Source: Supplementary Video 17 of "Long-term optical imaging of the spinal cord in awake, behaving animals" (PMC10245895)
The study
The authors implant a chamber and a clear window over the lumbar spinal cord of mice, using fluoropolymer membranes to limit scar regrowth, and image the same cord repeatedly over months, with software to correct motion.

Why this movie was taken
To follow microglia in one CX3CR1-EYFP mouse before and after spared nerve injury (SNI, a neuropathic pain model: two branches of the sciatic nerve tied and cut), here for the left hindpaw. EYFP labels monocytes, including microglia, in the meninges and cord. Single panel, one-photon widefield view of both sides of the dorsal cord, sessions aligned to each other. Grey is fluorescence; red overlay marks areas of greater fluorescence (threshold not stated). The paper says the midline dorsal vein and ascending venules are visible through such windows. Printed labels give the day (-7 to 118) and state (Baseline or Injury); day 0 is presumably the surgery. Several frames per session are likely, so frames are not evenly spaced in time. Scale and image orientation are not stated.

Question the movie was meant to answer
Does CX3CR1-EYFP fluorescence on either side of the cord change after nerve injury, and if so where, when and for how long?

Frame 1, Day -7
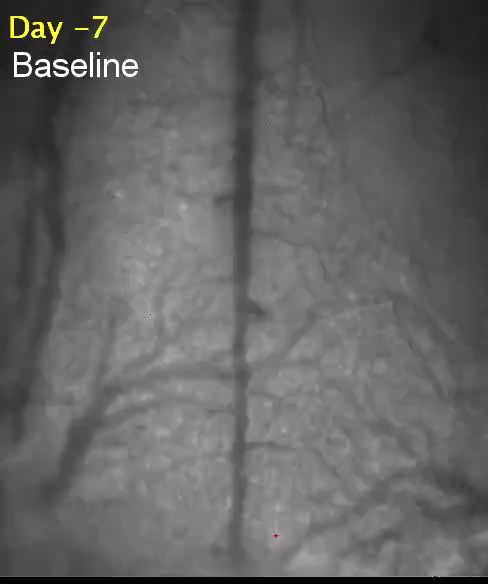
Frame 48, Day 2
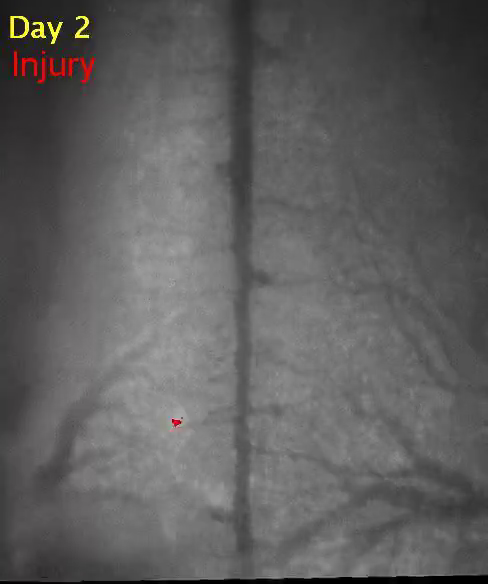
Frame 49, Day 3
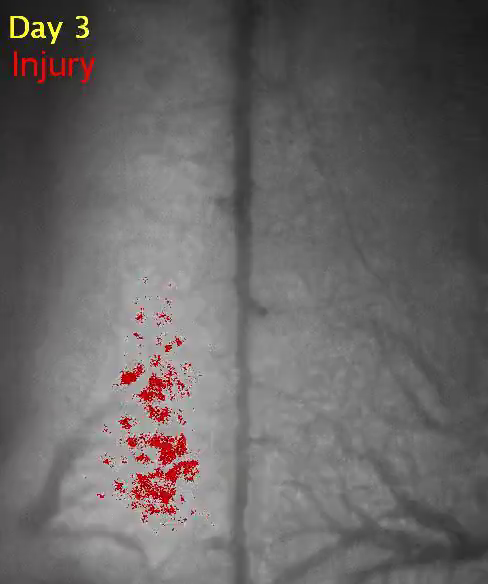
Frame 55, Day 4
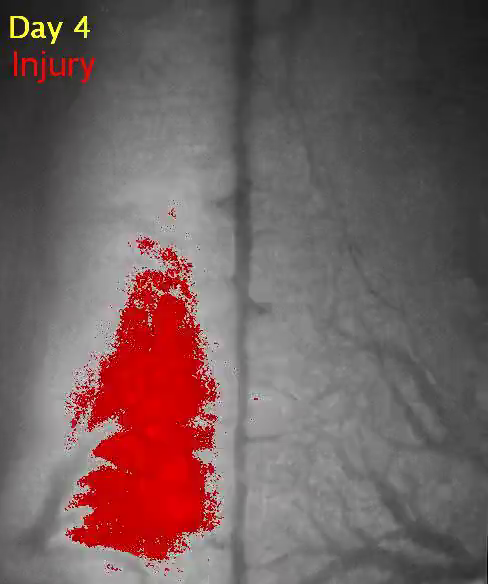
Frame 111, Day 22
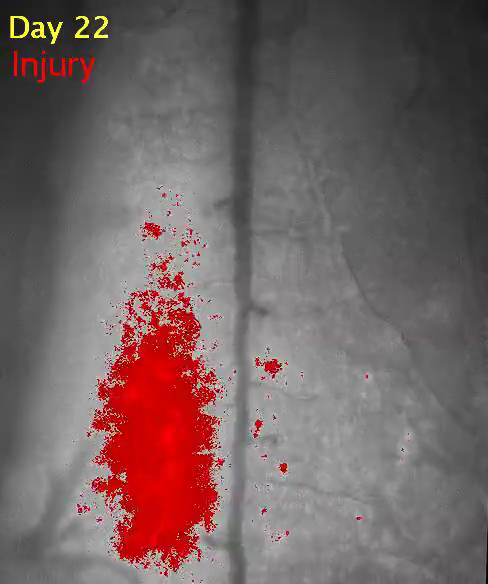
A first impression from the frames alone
Step-like onset between Days 2 and 4, after a possible sub-threshold brightening. Frames show isolated specks on Days 1-2, many foci along most of the later territory on Day 3, and a nearly continuous territory on Day 4. The Day 3 foci appear along a long stretch at once rather than spreading from one point. The notes also found the side-to-side ratio already raised on Day 2, although illumination could explain that. In other work, injured afferents raise CSF1 within a day and microglia start dividing around day 2. Inference: a long zone is primed in parallel, then crosses threshold, rather than a wave travelling along the cord. The threshold makes the step look sharper than it is.

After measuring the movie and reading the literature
Injured-side microglia brighten together within four days
In one mouse, microglial fluorescence on the nerve-injured side of the spinal cord changes little in absolute brightness until Day 2 and then climbs over Days 3 and 4 along a long stretch at about the same time; a display cut-off makes this look more sudden and patchy than it is, and the authors already plot the rise.

After spared nerve injury on the left, microglia in the left dorsal horn brighten. The first reader saw specks on Days 1-2, many foci on Day 3 and a nearly solid territory on Day 4, and proposed a long zone primed in parallel that then crosses a threshold. The tests that would settle this, a second movie, finer sampling, sham footage and cell counts, are not available; this is one mouse and one session per key day.

The described pictures are real: almost no red through Day 2, about 4,300-5,100 pixels on Day 3 and over 30,000 on Day 4. The early specks move between sessions, and similar ones occur at baseline and on the right, so they are unlikely to be first foci.

Part of the step is real. Brightness read approximately under the overlay stays near baseline through Day 2 (132 against 124-136), then reaches 166 on Day 3 and 196 on Day 4. Fig. 6h shows the same course. The display exaggerates it: Day 3 is about half to two thirds of the way up but only about 13% red, and blending early and Day 4 images through a cut-off gives sparse red at half the rise and rapid filling after it.

A parallel rise is the simplest reading for the caudal zone. The Day 3 fraction is flat over 260 pixels, while a simulated one-day front tilts more than any baseline session. A half-day front would lie inside the noise. Rostral rows do not fit cleanly: they are further along by Day 3, perhaps through a side-wide offset on a small plateau.

The Day 1-2 rise is uncertain in this movie. The left-right ratio is raised, but partly because the right side dims; it is no higher on Day 2 than in the second Day 1 session by side index, and it includes rostral cord. In Fig. 6j, three of three injured mice rise from Days 0-1 and two of two sham mice do not. Two injured mice climb nearly linearly, which argues against a general threshold.

None of five other movies shows microglia or nerve injury. The paper states and plots the increase. Earlier rat work places microglial division at Day 2 and CSF1 message in injured neurons from Day 1, and later work confines microgliosis to the injured fibres' territory. Whether CSF1, division or more EYFP per cell is responsible here is untested. What remains beyond print is a modest along-cord comparison in one mouse.

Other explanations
1. Parallel priming and a true biological threshold (first reader), about 12%. For: absolute brightness flat to Day 2, then fast, in 1 of 1 movie. Against: two of the 3 injured mice in Fig. 6j ramp almost linearly from Day 0-1. Priming itself is untested.
2. Travelling front along the cord, about 7%. For: absolute index gain on Day 3 is larger caudally (0.12-0.14) than rostrally (about 0.07). Against: the caudal end also has the higher plateau, and the fraction is flat over rows 290-550. A one-day front is disfavoured; a half-day or faster front is not excluded. Rostral rows 90-210 reach 0.73-1.28 of their plateau on Day 3 against 0.60-0.81 caudally, which is the opposite of uniform; their plateau is small (0.05-0.10), so a side-wide offset could cause it, but this is not shown.
3. Illumination or focus drift, about 3% as the cause of Days 3-4, about 50% as a contributor to Days 1-2. For: the two Day 1 sessions differ by about 10% in brightness and by 0.017 in caudal side index; the Day 1-2 rise includes rostral cord. Against: Days 3-4 are much larger, localised and persistent.
4. Infiltrating monocytes, about 3%. For: the reporter labels them. Against: few found after nerve injury by parabiosis and Cx3cr1-GFP cytometry (PMC4804310); not tested here.

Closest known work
PMC10245895 (source, opened): nearest; same onset and apparently the same mouse, plus cohort; side averages only. PMC4813213 (opened): rat SNI, proliferation almost all in Iba1 cells with a sharp Day 2 peak, Iba1 mRNA peak Day 4, protein Day 7; same timing, separate animals, no onset by position in the passages read. PMC4829214 (opened): rat SNI, M-CSF mRNA up in DRG from Day 1, dividing Iba1 cells at Day 2. PMC4804310 (opened): proliferation peaks about Day 2; little infiltration. PMC12071663 (opened): Day 7 microgliosis confined to the territory of injured fibres across neighbouring segments. PMC9265514 (review, opened): proliferation in the first few days. PMC2374773 (opened in part): Cx3cr1-GFP after peroneal ligation. The later Nature Methods version was not found in the search and not read. Left as new: only the along-cord comparison within one living mouse.

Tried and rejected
Fine texture as predictor of Day 3 foci: baseline AUC 0.50, Day 2 0.55, Day 1 0.69; Day 3's own high-pass gave only 0.53, so the positive control failed and discrete foci are not ruled out. Caudal-minus-rostral contrast on Day 2: -0.054 against -0.068 +/- 0.006 (5 sessions), about 2 SD, while the two Day 1 sessions differ by 0.010; inconclusive. My first report called two later sessions a same-day pair; they are Days 8 and 13, so that comparison is withdrawn. Side index on Day 2: 0.24 of plateau, no higher than 0.24 in the second Day 1 session; left-out baseline sessions reach -0.16 to +0.13. Day 2 slope along the cord, -0.20, lies within baseline scatter. Across the width, Day 3 fraction falls from 0.92 laterally to 0.61 medially (0.37-0.44 next to the vein); Day 4 falls similarly, 1.34 to about 0.95-1.02, so it is not called a lateral front.

